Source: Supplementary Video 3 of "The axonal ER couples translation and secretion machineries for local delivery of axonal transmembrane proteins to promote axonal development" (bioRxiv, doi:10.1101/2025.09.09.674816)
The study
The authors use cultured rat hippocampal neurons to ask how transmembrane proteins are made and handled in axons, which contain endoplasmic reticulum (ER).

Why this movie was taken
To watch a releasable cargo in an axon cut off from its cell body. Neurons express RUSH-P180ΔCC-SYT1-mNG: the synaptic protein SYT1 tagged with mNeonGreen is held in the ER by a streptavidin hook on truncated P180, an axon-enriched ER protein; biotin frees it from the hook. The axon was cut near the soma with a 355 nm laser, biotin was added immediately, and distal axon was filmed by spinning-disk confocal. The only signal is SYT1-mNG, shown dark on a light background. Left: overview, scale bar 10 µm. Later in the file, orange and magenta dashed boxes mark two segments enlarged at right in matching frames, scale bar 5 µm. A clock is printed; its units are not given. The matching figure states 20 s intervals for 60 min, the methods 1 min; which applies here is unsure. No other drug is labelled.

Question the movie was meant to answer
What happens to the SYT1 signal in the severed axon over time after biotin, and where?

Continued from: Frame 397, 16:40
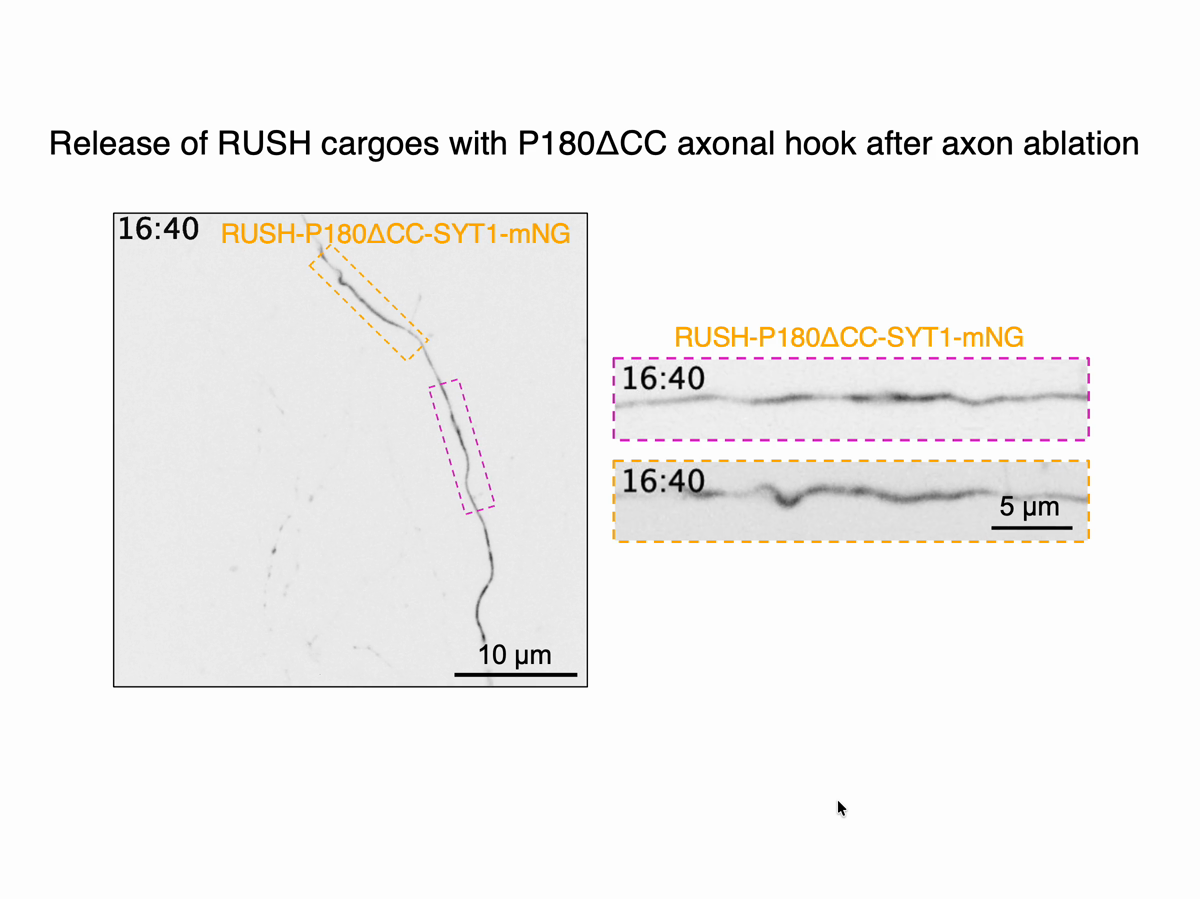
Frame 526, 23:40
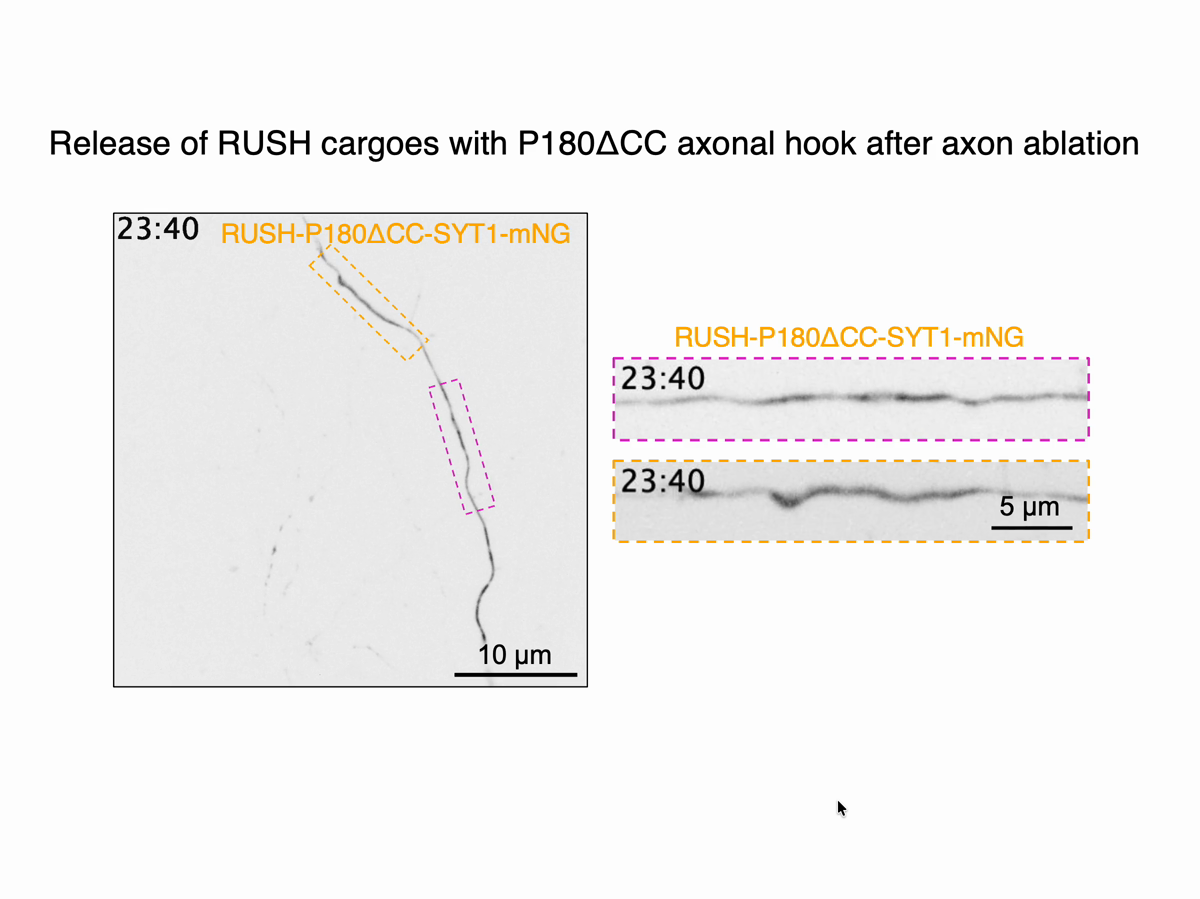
The severed axon is still keeping most of its SYT1 in the ER-like strand almost 24 minutes after biotin. No punctum travels along either segment at any 20 s time point in this interval, although two crossed between 06:40 and 11:20, so carrier traffic is intermittent, not a wave. In uncut neurons, SYT1 released in the soma is already leaving the Golgi by 20-30 min [PMC9894587], so export here looks slow or restricted to a small fraction. Axonal ER may have few exit sites: a companion movie of this study shows the exit-site protein SEC23A at only a few spots on axonal ER. Some SYT1 may also still be hooked, since 40 µM biotin does not release cargo promptly in every cell even in culture lines [PMC12708715]. Injury could slow export too. Balanced movement within the strand would not show.

The dense magenta stretches have become less separated from the links between them since about 10:00, as expected if freed cargo spreads within the ER, though the change is modest.

In the orange segment, the kink stays sharp until about 19:00, then becomes shallower from 20:20 without straightening fully. This partial relaxation favours local, reversible bending of the shaft or its ER over progressive collapse, and weakens the case for an injury response. The strand remains continuous through it, with no visible fragmentation.

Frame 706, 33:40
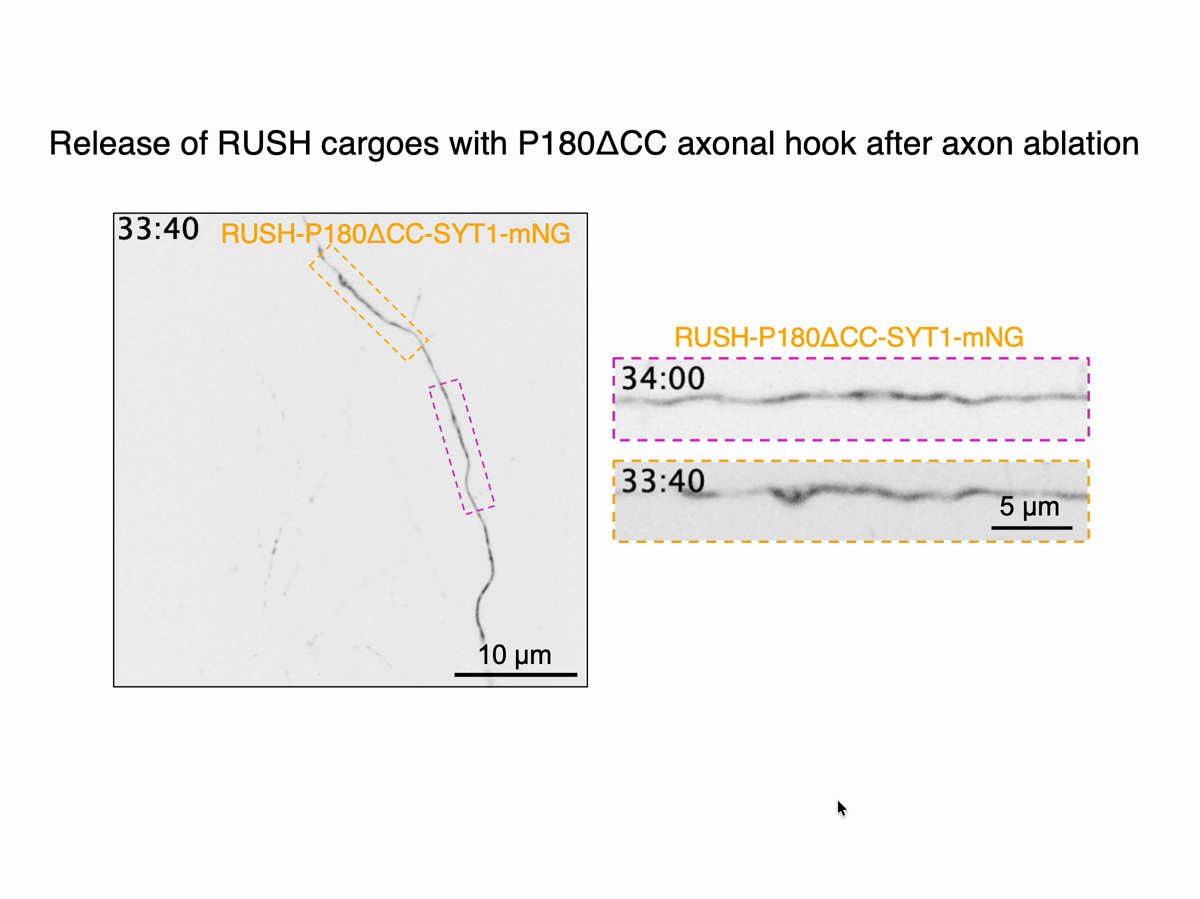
The severed axon still holds most of its SYT1 in the strand at nearly 34 minutes. No carrier runs through either segment and there is no clear depletion, so the lull in transport continues. The magenta dense patches are about as distinct as at 23:40: any spreading of freed cargo within the ER has not visibly gone further, and the slight overall dimming could be bleaching.

The orange segment changes more in shape than in content. The kink, shallow at 25:00, deepens again by 27:00-29:00, then subsides into a compact, uneven clump by 31:00-33:40. The stretch of strand toward the magenta segment grows wavier from about 28:00, and at 31:00-31:40 it dips sharply at a second place, only to lie nearly flat again by 32:00. The short stretch on the other side of the kink looks denser around 29:00-30:40. A bend that comes and goes within a minute, with the strand unbroken through it, points to slack shifting along a flexible shaft, or to ER moving inside it, more than to export or to progressive injury. The clump may hold a larger SYT1-bearing compartment as well as folded strand; SYT1 alone cannot separate them.

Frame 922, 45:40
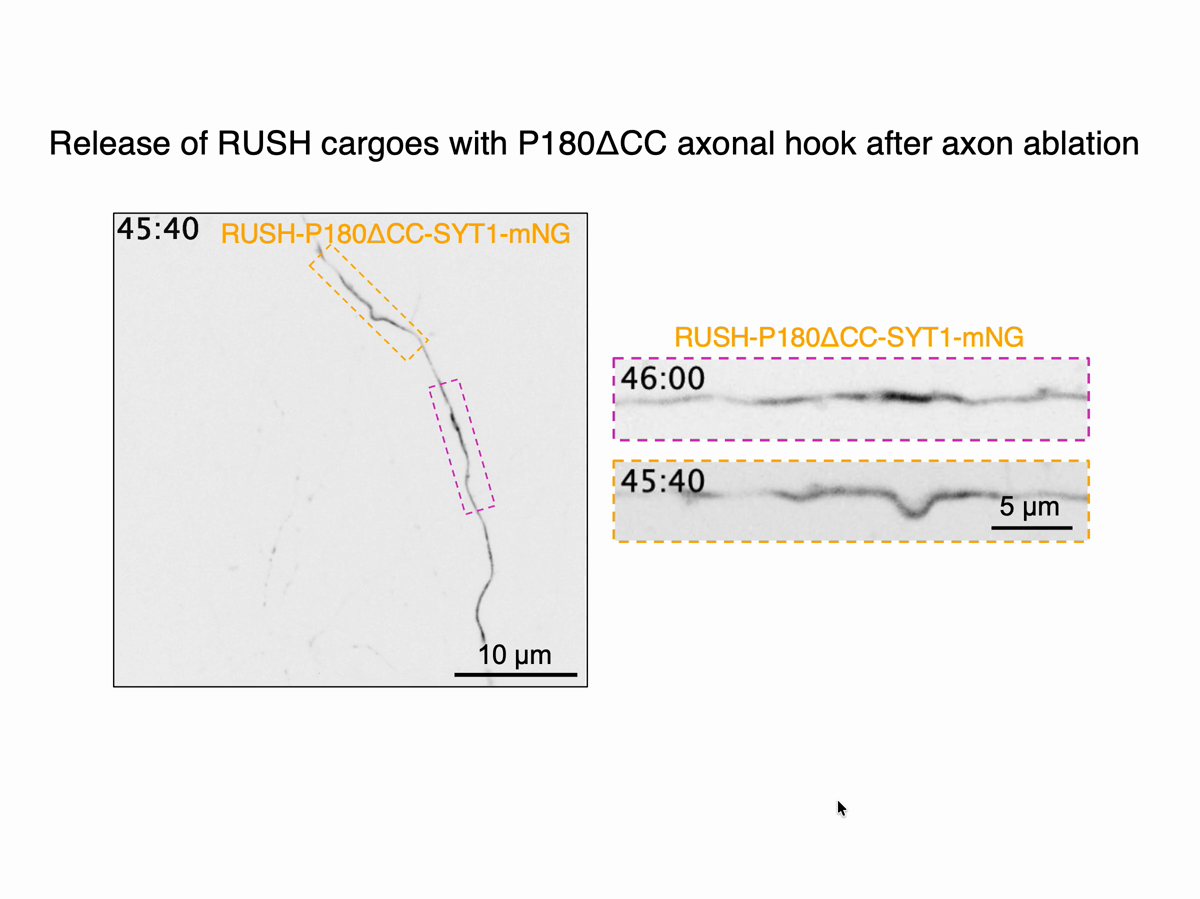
The severed axon now moves SYT1 in larger compartments, and in both directions. A dense spot leaves the orange clump at about 35:40, creeps toward the magenta segment at roughly 0.06 µm/s by the overview's bar, and reaches the near end of that segment by 38:40. It waits there to 40:20; the strand then bulges at 40:40 and the spot is gone by 41:00. The orange strand flexes where the spot passes at 36:40-37:20, and a bend forms there by 37:40, deepens by about 39:00 and then holds after the spot has moved on. A bulky organelle pulled along a thin axon could set off such a bend, but slack in the shaft may be enough, since the strand dipped briefly at this place before. The old clump flattens as the spot leaves.

The compact magenta patch comes from the opposite side. An elongated dense stretch lies beyond the segment at 38:40, fainter at the segment's far end at 39:00, and the patch fills the middle at 39:20. That is about 11 µm toward the orange segment in 40 s, against the direction of the earlier small carriers. The segment's total signal rises by about a fifth without loss from its flanks, so SYT1 was brought in; bunching of local ER would not do this. It is probably one large carrier or a cluster, perhaps an endosome, lysosome or autophagosome moved by dynein. From 43:40 it shuttles about its own length, away from the orange segment and back.

At 45:00 a small punctum appears at the patch's far side and moves off in the usual direction. It may have split from the patch.

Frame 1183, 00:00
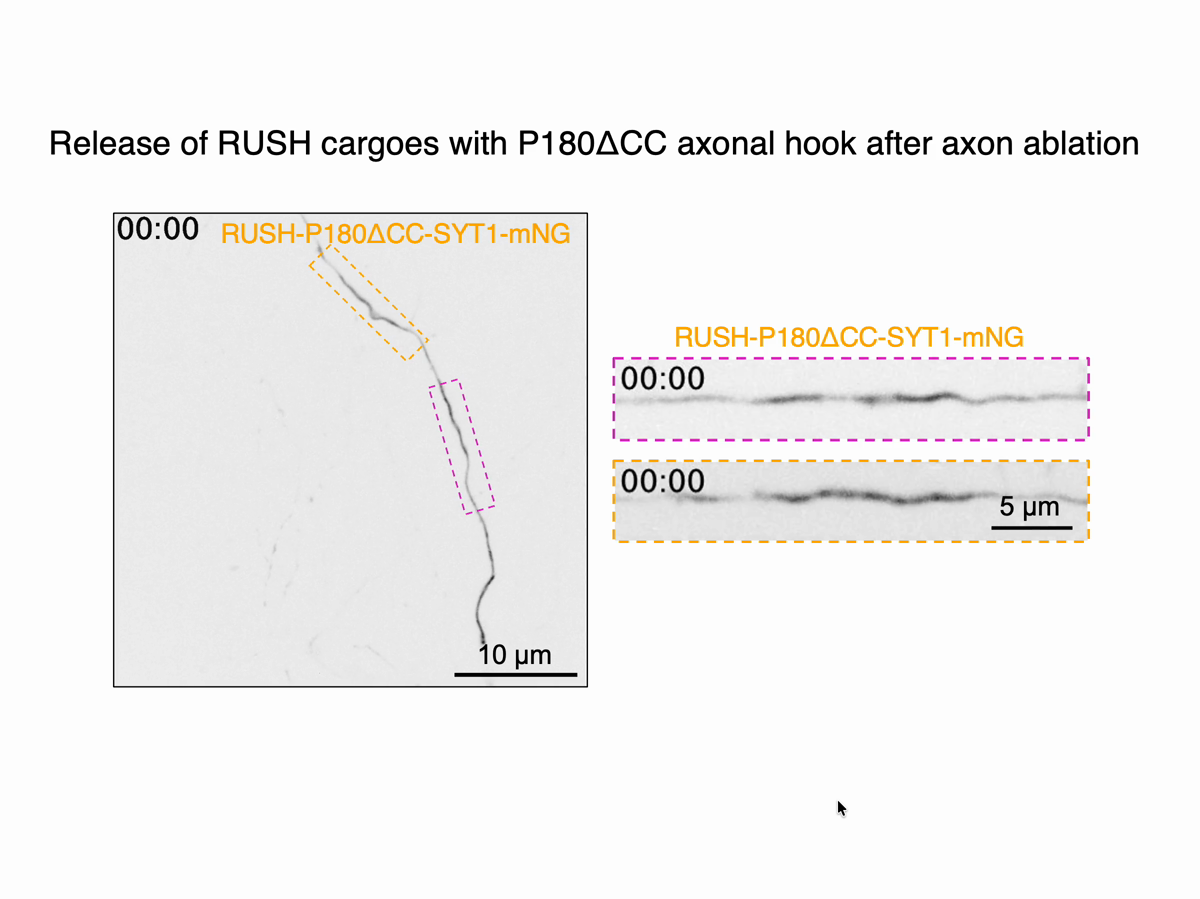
The severed axon still moves discrete SYT1 carriers late in the hour, while most SYT1 stays in the strand. The punctum seen beside the patch at 45:00 creeps on beyond the magenta segment at about 0.04 µm/s by the overview's bar until 50:40, then stalls. A faster one enters the orange segment at 53:00, rides along the bent strand at 53:20-53:40, reaches the near end of the magenta segment at 54:00, pauses beside the patch at 54:40-55:00, and is well beyond it by 57:00, about 27 µm in four minutes. It keeps the direction of the carriers seen before 12 minutes. Because it follows the bend, its microtubule track probably bends too, so the shaft itself, not just a loop of ER, is likely curved there.

Larger material again moves the other way: a dense clump enters from the field's far edge at about 52:00, advances toward the magenta segment until about 56:00, and lingers. The magenta patch shuttles back and forth to 57:40, then slides toward the orange segment and thins into the strand by 59:20. A mobile compartment or cluster explains this better than a fixed bouton or exit site.

The overview's 00:00 is one hour, not the start, since the late bend is still there; only the last enlargements have returned to baseline. At one hour the orange strand is about 16% fainter and the magenta segment is as bright as at first, with imported SYT1 in it. Neighbouring faint puncta fade more than either, so the orange loss need be no more than bleaching.

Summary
The severed axon carries SYT1 in a largely continuous, ER-like strand. Biotin should free it from the P180-based hook, and the soma can no longer resupply it. For six minutes the strand barely changes, although freed cargo could still be in the same membrane. Then single puncta run along the shaft: one at 06:40-08:40, a second at 08:40-11:20, a slow one at 45:00-50:40 and another at 53:00-57:00. All go from the orange segment toward and past the magenta one, at about 0.04-0.24 µm/s by the overview's bar (about twice that by the enlargements' bar), with pauses. No such run is seen between 12 and 35 minutes.

Larger SYT1-bearing compartments move too. A dense spot creeps from the orange clump to the magenta segment at 35:40-38:40. An elongated one arrives from the opposite side at 38:40-39:20, becomes the magenta patch, shuttles, and thins out by 59:20. A clump enters from the field's far edge at about 52:00.

Most SYT1 stays in the strand throughout. The orange strand kinks near 16:00, dips briefly at a second place at 31:00-31:40, and bends there lastingly from 37:40 as the first kink flattens. The shaft never visibly breaks. The overview's last 00:00 is one hour, because it keeps the late bend, so the clock reads minutes and seconds; only the last enlargements return to the start.

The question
After biotin, a small part of the SYT1 in the severed axon travels as discrete carriers through both segments, first at 06:40. The rest remains along the shaft for an hour. The orange strand loses about 16% of its signal, less than neighbouring faint puncta lose, so bleaching could account for it; the magenta segment ends as bright as it began because SYT1 was carried into it.

New carriers cannot come from the soma after the cut, so local export from axonal ER is the likely source. It is not proven: no punctum is clearly seen to form from the strand, some enter from outside the field, and some may be endosomes loaded earlier. There is no ER, exit-site or surface marker and no minus-biotin axon. Companion movies add support: an axon not labelled as cut, with the same hooked cargo, goes from a smooth strand to puncta while much of the strand remains, and SEC23A marks a few spots on axonal ER, so exit sites are present in axons.

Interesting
1. Small carriers all move one way, and the fastest large compartment moves the other way. In uncut axons, SYT1 released in the soma mostly moves away from it [PMC9894587], so the small ones are probably outward-bound on kinesin and the large ones may be dynein-driven endosomes, lysosomes or autophagosomes. I am confident of the opposite directions, not of the identities or of which side faces the soma. Filming the cut site together with LAMP1, LC3 and an ER marker would test this.

2. The magenta patch is imported, not bunched local ER: it tracks in from outside within 40 s and raises the segment's signal by about a fifth. I am confident of the gain, and fairly confident that the dense stretches at 38:40, 39:00 and 39:20 are one object. Imaging every second, or photobleaching the segment just before an arrival, would confirm it.

3. The orange strand bends reversibly, and the lasting bend forms where a dense spot passes. A later punctum follows the bend, so the shaft itself is probably curved. Slack after the cut, or a bulky organelle distorting a thin axon, could cause it. A membrane fill in cut and uncut axons would separate these.

4. Much SYT1 remains in the strand for an hour. Axonal ER exit may be capacity-limited, or cargo may stay hooked. I am fairly confident of retention, but bleaching prevents measuring its fraction. Comparing biotin doses, hook and cargo imaged together, SAR1 inhibition and matched uncut axons would distinguish these.

